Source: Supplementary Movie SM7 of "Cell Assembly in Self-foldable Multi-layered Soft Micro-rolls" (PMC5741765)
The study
The authors make transparent two-layer films of silk fibroin and parylene-C that roll up into small tubes (micro-rolls) when an alginate layer beneath is dissolved with EDTA. Cells lying on the film are wrapped inside, and the authors test how they live and function there.

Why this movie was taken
It follows primary hippocampal cells from embryonic day 18 Wistar rats in a micro-roll. A title card reads "Time-lapsed observation of culture of hippocampal cells in the micro-roll". The last frame shows a green signal over a grey transmitted-light view, with a long horizontal micro-roll, cells outside it and a clock at 360 sec. The green dye is not named for this movie; it may be Fluo-4 (brighter when intracellular calcium rises), which the paper uses in hippocampal cells given glutamic acid. Whether glutamic acid is added here is unsure, as is whether the file has several sections with different clocks. Frame interval and scale are not stated.

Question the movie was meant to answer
How do hippocampal cells in a micro-roll look and behave over time in culture and, if a calcium section is included, does the green signal change, when and in which cells?

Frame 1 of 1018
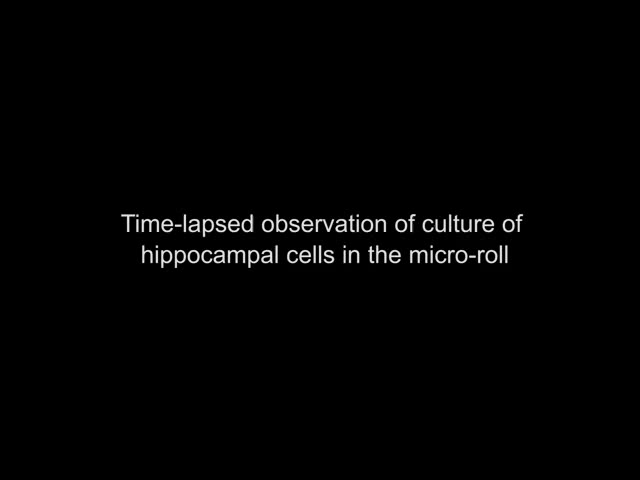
The system is a population of embryonic day 18 rat hippocampal cells enclosed in a rolled film of silk fibroin and parylene-C. At this age, dissociated hippocampus yields mostly young, postmitotic pyramidal neurons, with some interneurons and glial progenitors. In ordinary dishes, such neurons attach, extend several neurites, commit one to become the axon, and form synapses over one to three weeks. The roll should confine them so that somata cluster and neurites are guided along its wall, while medium still reaches them, probably mainly through the open ends.

The movie asks whether cells survive, stay in contact and extend processes in this tube. If a calcium section follows, it also asks whether they remain excitable. In mature hippocampal neurons, glutamate opens AMPA and NMDA receptors, and the resulting depolarization also opens voltage-gated calcium channels; cytosolic calcium can rise within seconds, then pumps and exchangers clear it. A calcium dye such as Fluo-4 would report this as brightening, but neither the dye nor a glutamate addition is confirmed here.

The cells' present state is unknown: this frame is only a title card announcing hippocampal culture in the micro-roll, so it shows nothing yet about viability, neurites or activity.

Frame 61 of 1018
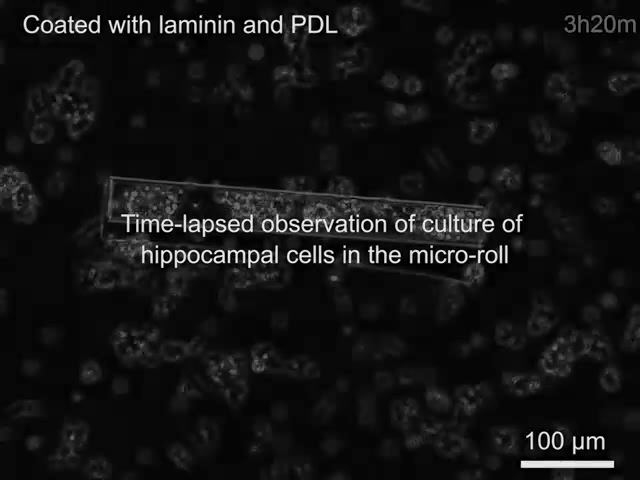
The hippocampal cells are in the first hours of culture, when dissociated neurons normally settle, adhere and begin to put out lamellipodia and short neurites. At 3h20m, rounded somata are packed along the roll, a tube roughly 400 µm long by the scale bar. They form a separate clump near one end and a denser stretch beyond a sparse gap. Outside, cells lie singly or in small clusters, giving a comparison with unconfined neighbours.

The caption adds that something, probably the film or the dish too, is coated with laminin and PDL (poly-D-lysine). PDL's positive charges hold the negatively charged cell surface, while laminin engages integrins and, in other cultures, speeds axon outgrowth through actin and microtubule assembly in the growth cone.

No neurites can be made out yet. The brightening since 0h40m is the movie fading in, so it says nothing about cell activity, and movement or attachment cannot yet be judged.

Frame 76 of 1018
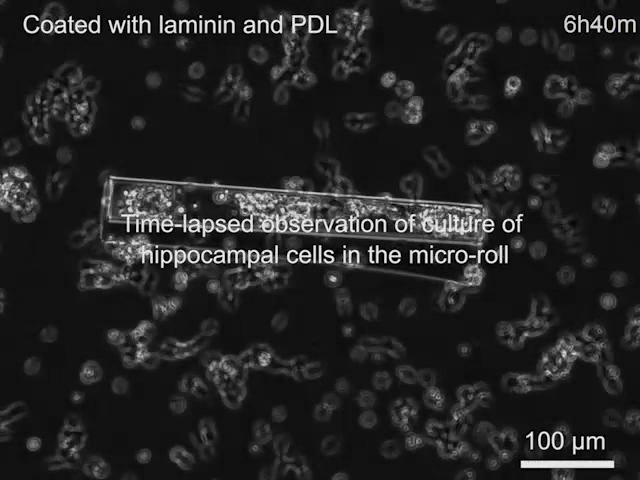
The hippocampal cells inside the roll are starting to gather into tighter groups, which suggests that cell–cell adhesion is competing with their hold on the coated wall. Between 3h20m and 6h40m, the edge of the dense stretch facing the sparse gap draws back, leaving one rounded cell behind. Farther along, that stretch now looks more like separate clumps, while the clump near the roll's end stays in place.

In other neuronal cultures, N-cadherin and NCAM join neighbouring somata, and actomyosin tension compacts them. That probably happens here, favoured by the crowding, although cells settling into focus could also sharpen the clumps.

Outside, most clusters hold their positions while individual cells shift at their edges, consistent with attachment and local motility on the coated surface. No neurites can be resolved; the paired outlines around some cells may be optical halos. The continuing brightening is still mostly the fade-in.

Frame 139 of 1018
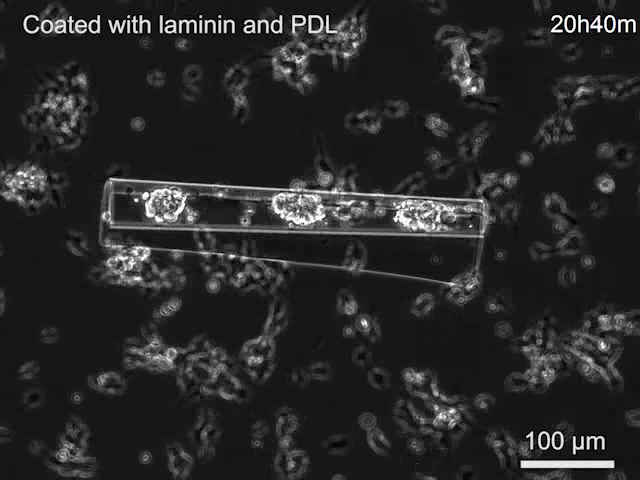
The hippocampal cells in the roll are consolidating into three compact aggregates, so cell-cell adhesion appears to be winning over hold on the wall. Between 6h40m and 20h40m the continuous stretch splits. Three masses are already recognisable by 8h40m, and they then tighten slowly while the space between them mostly empties. The middle mass is still drawn out along the tube at 18h00m but rounded by 20h40m, which suggests cells or processes under tension were pulled in or let go. This sustained gathering makes the earlier focus explanation less likely as the main cause. Cadherin contacts and actomyosin contraction probably drive it, with the narrow tube restricting cells to meeting along one axis.

Outside, cells also merge, but into looser, branching networks. One chain reaches from a cluster toward cells beside the roll and seems to join them by 18h00m to 20h40m, probably by migration along neighbours or neurites. A faint line between aggregates in the roll might be a process or a film edge, so neurites remain unproven.

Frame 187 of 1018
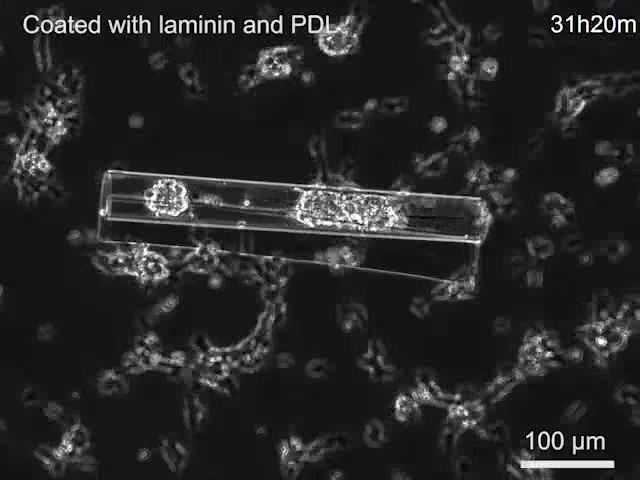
The two aggregates farther along the tube draw together and fuse, suggesting that cell-made links are pulling whole clusters across the wall. Both move toward each other, the end mass travelling farther after rounding up by 24h00m. Strands span the gap between them from about 24h00m and are distinct by 26h00m to 27h20m. The approach is slow until 29h20m; then the remaining gap of roughly 45 µm closes within two hours, leaving one elongated mass at 31h20m.

The strands are probably bundled neurites, perhaps with migrating cells; this strengthens the case for processes over a film edge, though without a marker it is not proven. Actomyosin tension could shorten them, with sudden acceleration if adhesions to the wall gave way. Cadherins would then hold the fused cells together. The first aggregate stays separate, so its anchorage may be stronger or its links weaker.

Outside, the network also condenses into an arc around a cleared space and cords joining clusters, so tension is not unique to the roll, but the tube directs it along one axis.

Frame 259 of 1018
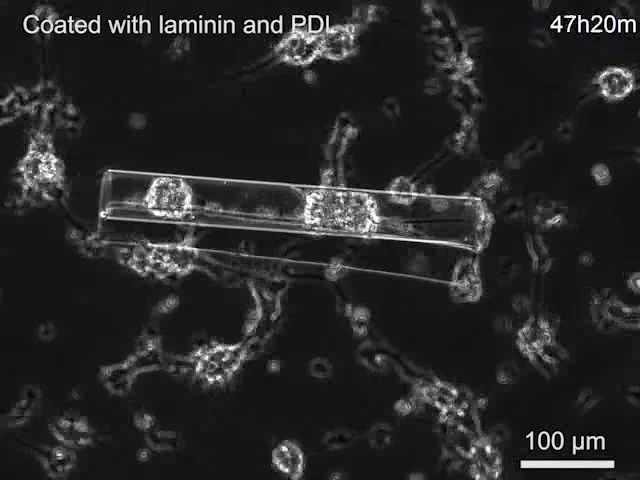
The fused hippocampal aggregate finishes compacting, then the roll's contents settle into a near-stable tug-of-war. The fused mass shortens from about 120 to 80 µm along the tube, almost all by 34h00m, as its cells probably maximise cadherin contacts under cortical actomyosin tension. It later drifts roughly 10 to 15 µm toward the first aggregate by 42h00m and then holds.

The first aggregate barely moves, although a thin cable with small cell-like swellings persists along the space between them. If this is a neurite bundle, adhesion to the coated wall and processes running toward the roll's far end probably balance its pull. A film edge could account for part of that line.

Outside, the arc draws into a compact cluster, other groups round up, and two come into contact by 47h20m. Thin, straight processes now join or trail from clusters, making fasciculated neurites more likely, though their identity remains unmarked. Continued movement and process extension indicate that many cells are alive, but not whether they signal electrically.

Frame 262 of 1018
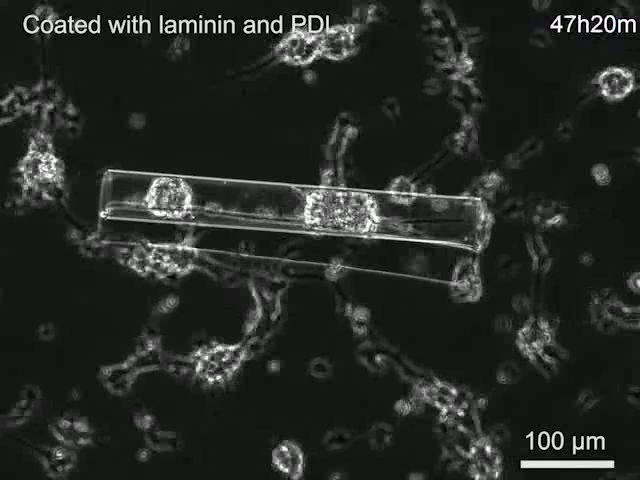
The hippocampal cells show no change here: the clock stays at 47h20m, and the two aggregates, the cable between them and the outside clusters keep the same positions and outlines. Since no culture time passes, this stillness is not evidence that the tissue has reached equilibrium or stopped moving. The case for a balance of forces still rests only on the hours after 42h00m.

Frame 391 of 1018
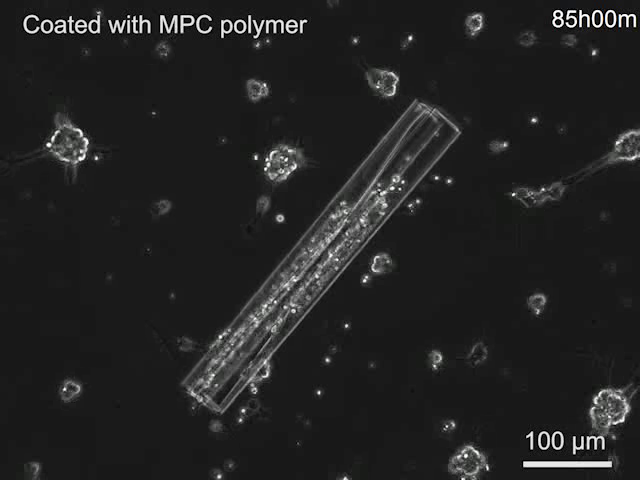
The movie now shows a different roll and a fresh culture, coated with MPC polymer, and here the hippocampal cells join into one continuous cord. MPC polymers reduce protein adsorption and cell attachment (PMC7736026), leaving integrins little to grip. At 0h00m loose cells line nearly the whole tube, about 420 µm; by 17h30m they have drawn into separate patches and mostly vacated one end. The small clump left there joins the neighbouring mass by about 29h30m, and this mass moves inward to meet the middle group by 41h30m. Cells bulging from the opposite mouth are no longer prominent. The last gap closes by 57h30m, and a cord of roughly 300 µm then persists to 85h00m with little change.

Weak wall adhesion probably lets patches slide and fuse through cadherins, whereas laminin/PDL anchorage may have kept the earlier aggregates apart; different cell numbers could also contribute. The line dividing the cord is probably a film layer. Outside, cells form isolated, rounded clusters with short processes rather than a network. By about 59h30m a spindle-shaped cell lies joined by a short process to the roll's side and stays there to 85h00m, so contact with the substrate is reduced but not absent.

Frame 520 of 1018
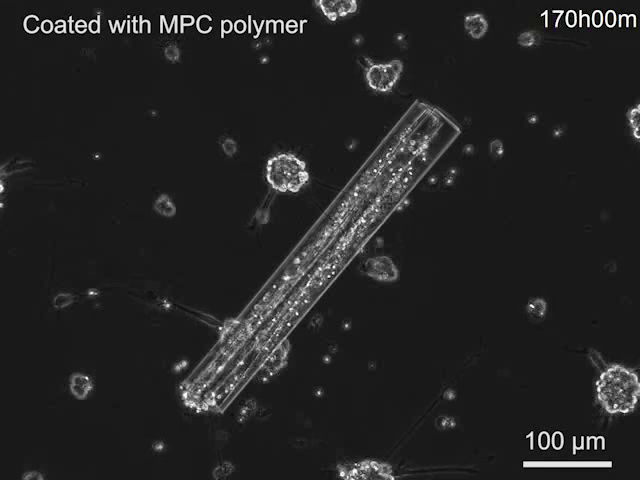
The hippocampal cord stops behaving like a compacting mass and spreads along the tube, from roughly 320 µm at 85h00m to nearly the roll's full length, about 400 µm, at 170h00m. Its front gains only about 10 µm by 109h00m, then advances near 1 µm per hour into the empty end, far slower than single migrating neurons in other cultures; other cells gather at the opposite mouth by 127h00m and bulge from it later. Slow collective spreading along neurites or glia is probable, with division of glial progenitors possibly adding cells, but no division is resolved. Small bright bodies also multiply in the cord; these could be rounded or dying cells, so spreading does not prove that all are healthy.

Links through the roll's side come and go. The spindle-shaped cell joined there detaches and moves away by 105h00m, leaving short protrusions; a new process reaches outward by 152h30m and is long and taut by 170h00m, probably a neurite bundle, though its direction of growth is unclear. Outside, separated cells are drawn into a neighbouring cluster by 99h00m, and clusters stay rounded as their processes extend and retract, consistent with weak anchorage on MPC.

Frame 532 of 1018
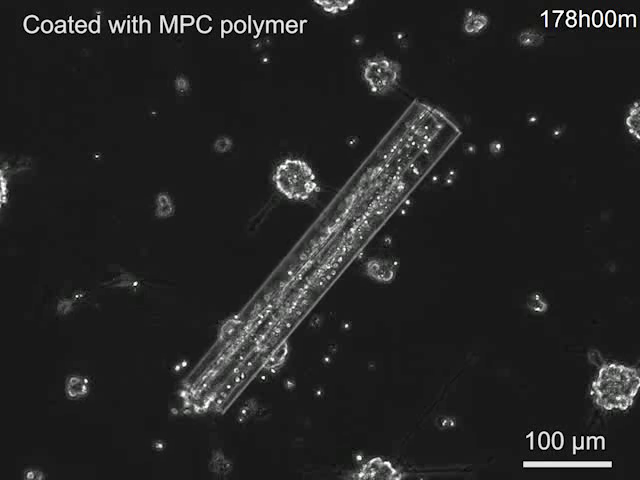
The hippocampal cells now remodel their links outside the roll while the cord inside keeps its length. A small cell sitting on a process about 30 µm from the large neighbouring cluster travels back along it, reaches the cluster by 172h00m and is no longer distinct by 176h00m, while the process stays behind. This supports process-guided movement, at roughly 15 µm per hour, a speed typical of migrating neurons in other cultures. The cluster then shifts about 10 µm toward the roll, where faint processes run between them, so tension in that link may be pulling it across the poorly adhesive MPC.

The long process from the roll's side gives way between 172h00m and 176h00m. Its spindle-shaped part ends up farther from the roll and spreads as a small fan, consistent with recoil after lost adhesion or with a bipolar cell moving outward. The link was therefore not a stable axonal connection, though its identity remains unmarked.

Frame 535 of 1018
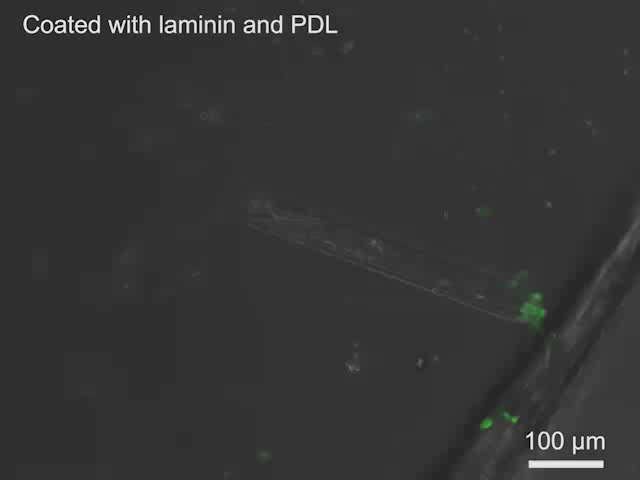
The movie switches to a separate laminin/PDL culture, where some hippocampal cells carry the fluorescent dye. The jump is not a response of the MPC cord, and its age is unknown because no clock shows. Labelled cells gather in a clump of roughly 30–40 µm at one mouth of a roll about 400 µm long, with dimmer cells beside it and a few bright ones outside. The rest of the roll holds a few cell-like bodies with little signal, so dye uptake, retention or resting calcium may differ between cells, or those cells may lie outside the focal plane.

If the dye is Fluo-4, living cells' esterases would trap it and its brightness would follow cytosolic calcium; a viability dye such as calcein would show mainly intact membranes. One frame cannot separate these. A thick, streaked rod crosses beside the labelled mouth, with bright cells near it; whether it is a fibre, a feature of the substrate or a tool cannot be told.

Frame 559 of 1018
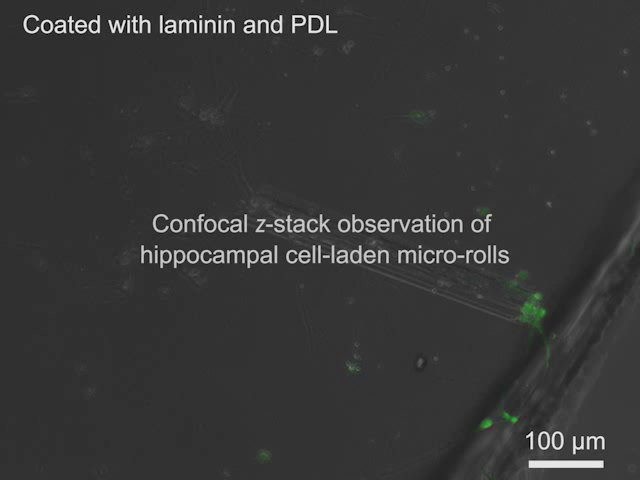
The labelled hippocampal cells have already grown processes past the roll's mouth. A thin dye-filled extension runs roughly 60 µm out from the clump there, and a labelled cell outside carries fine processes on opposite sides. Dye continuous with the cells makes these cellular processes rather than film edges, most likely neurites, though glia are possible without a marker. Laminin probably supports such outgrowth through integrins. Faint unlabelled fibres at the far mouth run toward a cell cluster with radiating processes, so cells inside may also be reaching outside neighbours there.

No cell moves, and the processes become clearer mainly because image detail sharpens, so this is neither growth nor a calcium response. The new caption identifies a confocal z-stack, which corrects my earlier reading: the weak signal along the roll may partly reflect cells outside the optical section, not only differences in dye uptake or calcium. In a stack, brightness changes would track depth, not activity.

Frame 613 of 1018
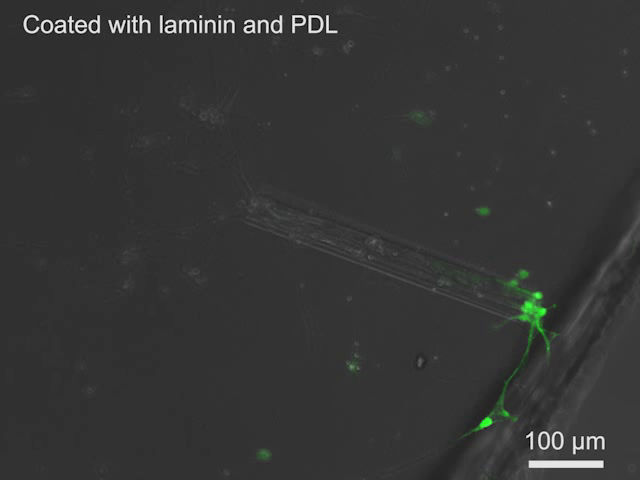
The hippocampal cells at the roll's mouth prove to be linked to a labelled neighbour outside by a process roughly 140 µm long. It leaves the clump beside the shorter extension already seen and meets a branched, web-like junction next to the outside cell's soma, which sends another fine process away on its far side. After a long hold on one image, the link emerges over a few successive optical sections, its two ends before its middle and without any cell moving. Growth cones, which in other cultures advance tens of micrometres per hour, could not do this; the confocal section is moving into the plane where the processes lie, so the brighter somata are not evidence of a calcium rise.

Length and branching favour neurites, possibly an axon, but the direction of growth and any synapse are unknown. Dimmer signal now extends into the roll, so some dye-bearing cells or processes lie inside too. Because cells and processes lie along the thick rod, it is more likely a fibre or substrate feature they can grow on than a tool.

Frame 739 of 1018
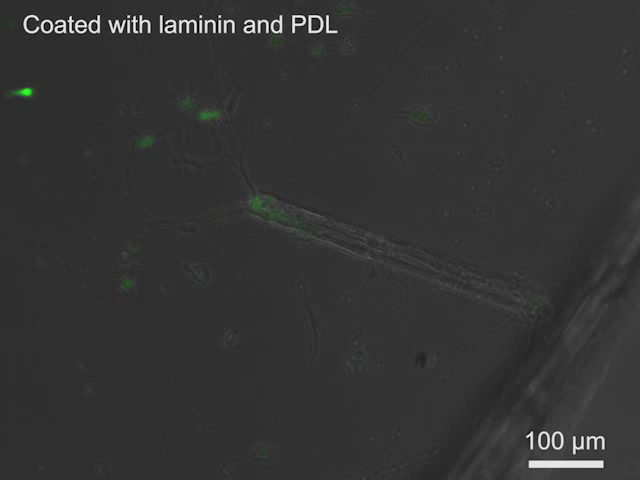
The hippocampal cells turn out to fill nearly the whole roll and to connect with neighbours outside at both mouths. As the z-stack advances, dye-filled somata appear first at the mouth beside the rod, then mid-roll, then packed near the far mouth, many elongated along the tube. This corrects my impression that the rest of the roll holds few labelled cells.

At the far mouth, one process runs roughly 100 µm to an outside cluster and another branch, bearing several cells, extends about 200 µm. The faint fibres seen there earlier are therefore cellular. At the first mouth, more fine processes branch out and meet the outside neighbour's far extension. They are probably neurites guided by laminin, though glia and synapses cannot be distinguished.

The sweep resembles a calcium wave, but unconnected cells outside follow the same order across the whole field, so the optical section is crossing a tilted culture. The final dimming likewise indicates neither death nor calcium clearance.

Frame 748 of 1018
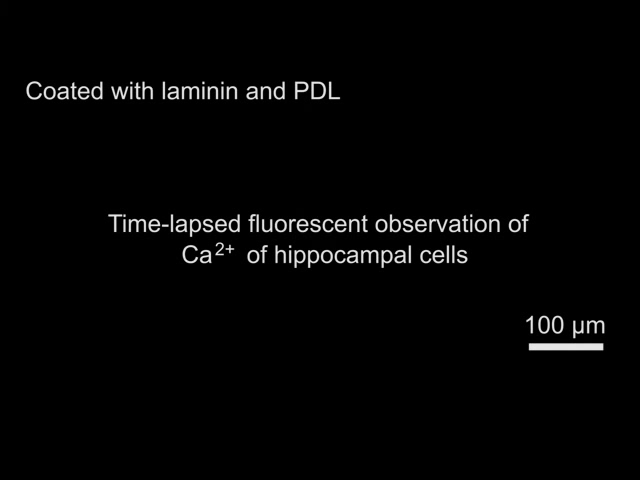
The labelled hippocampal cells show no change before the z-stack ends: dye-filled somata at the far mouth and in the outside cluster keep their places and nearly constant brightness, so no calcium event is seen there. The new title announces a time-lapse of Ca²⁺ in cells on laminin and PDL, which settles that the next section is meant to report calcium. The dye is probably Fluo-4, though it is not named, and neither is a stimulus such as glutamate.

In the coming section, brightness at a fixed focus can be read as cytosolic calcium. In other hippocampal cultures, spontaneous firing gives brief, repeated transients, often synchronized through synapses, whereas bath glutamate gives a broad rise that can last while receptors stay active; glial waves spread more slowly from cell to cell. Timing across the roll and outside cells should help separate these. Whether the same roll is followed remains to be seen.

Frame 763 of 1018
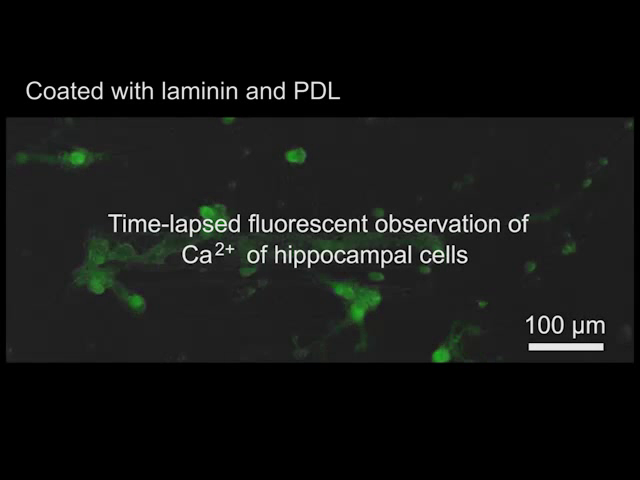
The hippocampal cells are shown at their starting calcium level, and no response can be read yet. Signal rises in every cell together with the cell-free background while no cell moves, so this is the section fading in rather than calcium entry.

Cells lie along the roll in a dim row and gather in a brighter clump at one mouth, where a short, dye-filled bridge joins the clump to a cell outside. Several outside somata are brighter still; one cluster sends out branching processes, and another cell extends a process about 75 µm toward a dimmer neighbour. These are probably neurites or glial processes supported by laminin. The dimmer cells inside may hold less dye, lie out of focus or have lower resting calcium, so each cell should be judged against its own baseline.

The different cell layout and missing rod suggest a different roll or field from the z-stack. Neither a clock nor a stimulus is shown.

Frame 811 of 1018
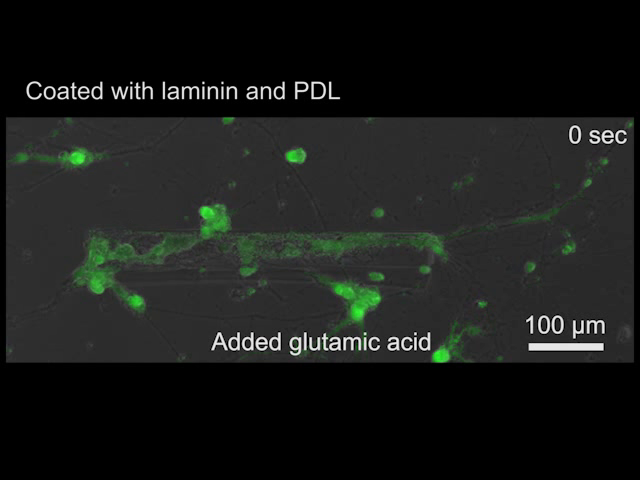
The hippocampal cells are still at baseline calcium as glutamic acid is added, which confirms the stimulus I had left open. Once the section has faded in, the movie holds a single starting image with the clock at 0 sec, so the constant brightness gives a reference level for each cell but cannot show whether the cells were firing spontaneously.

The cells form a nearly continuous strand along one side of a roll about 460 µm long. At the far mouth, a labelled process or chain of cells extends roughly 200 µm toward outside cells, and thin fibres with little dye cross the surrounding surface. These are probably neurites, offering routes for synaptic spread in addition to direct glutamate action.

If glutamate enters mainly through the mouths, diffusion to mid-roll would take tens of seconds, so outside cells and those at the mouths should respond first; a permeable wall would reduce that lag. The brightest rounded somata may hold more dye or already have raised calcium from stress, leaving less room to brighten.

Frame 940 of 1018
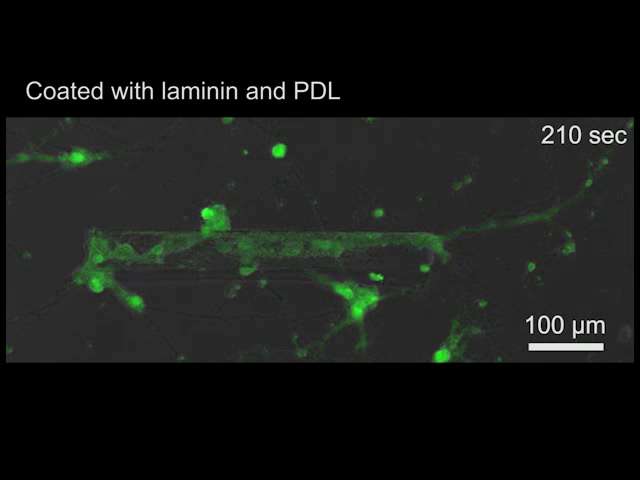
The hippocampal cells respond to glutamic acid with a broad calcium rise that starts late, peaks at once and then decays steadily. Nothing changes for about 40 sec after 0 sec; then, within roughly 15 sec, the strand in the roll brightens to nearly twice its starting level and the far-mouth process to about 2.7 times, peaking near 60 sec. Somata in the outside cluster gain only about 15% and the brightest ones hardly change, as expected if their dye was near its ceiling. AMPA and NMDA receptors, plus voltage-gated channels, probably admit the calcium; pumps, exchangers and receptor desensitization would then lower it. By 210 sec the roll is only about 20–35% above its start. The grey image also dims after 150 sec, so part of the later fall may be optical.

The response does not enter from both mouths: the far process, outside cluster and far half of the roll lead, and the first-mouth half follows about 6 sec later. In the same seconds a rounded outside cell slides some 20 µm toward the first-mouth side. Solution arriving from the far side probably explains the late onset, the order and the shift; conduction along the strand is possible, and the disturbance may have moved focus slightly.

One small cell beside the outside cluster does the opposite, brightening mainly after 150 sec while its neighbours fade, perhaps from failing calcium control or injury.

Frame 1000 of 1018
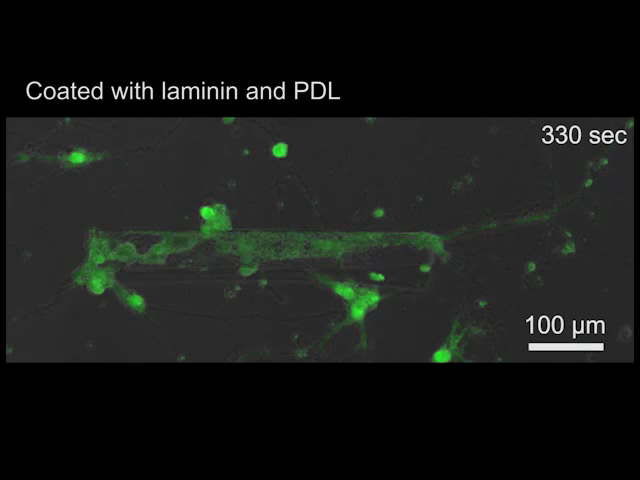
The hippocampal tissue now divides: thin processes lose signal to their starting level or below, while the strand in the roll stops fading and partly recovers. The roll is lowest around 220–250 sec, at roughly 20–30% above its start, then climbs to about 40% above by 330 sec, most clearly in the first-mouth half. Continued glutamate could keep calcium entering through partly active receptors, but the grey image also softens and brightens a little, so a focus change may contribute.

The far-mouth process returns to about baseline overall and its outer part drops below it; the outside cluster's fine branches do likewise, and a small cell body and process at the edge of the field lose about half their starting signal. Pumps and exchangers should return calcium to rest, and quickly in thin processes with a large membrane area for their volume, but probably not so far below it. Dye loss, bleaching, thinning of the process or defocus must therefore contribute.

The small cell beside the outside cluster reaches about 1.5 times its start near 240 sec and stays bright. Delayed calcium deregulation could do this; in cortical neurons it occurs at variable times, about 30 min after glutamate in one example (PMC9313431), so this would be early. Cells near the first mouth look rounder, which could be early swelling or focus. No synchronized transients or travelling wave appear, though images about 6 sec apart would miss brief ones.

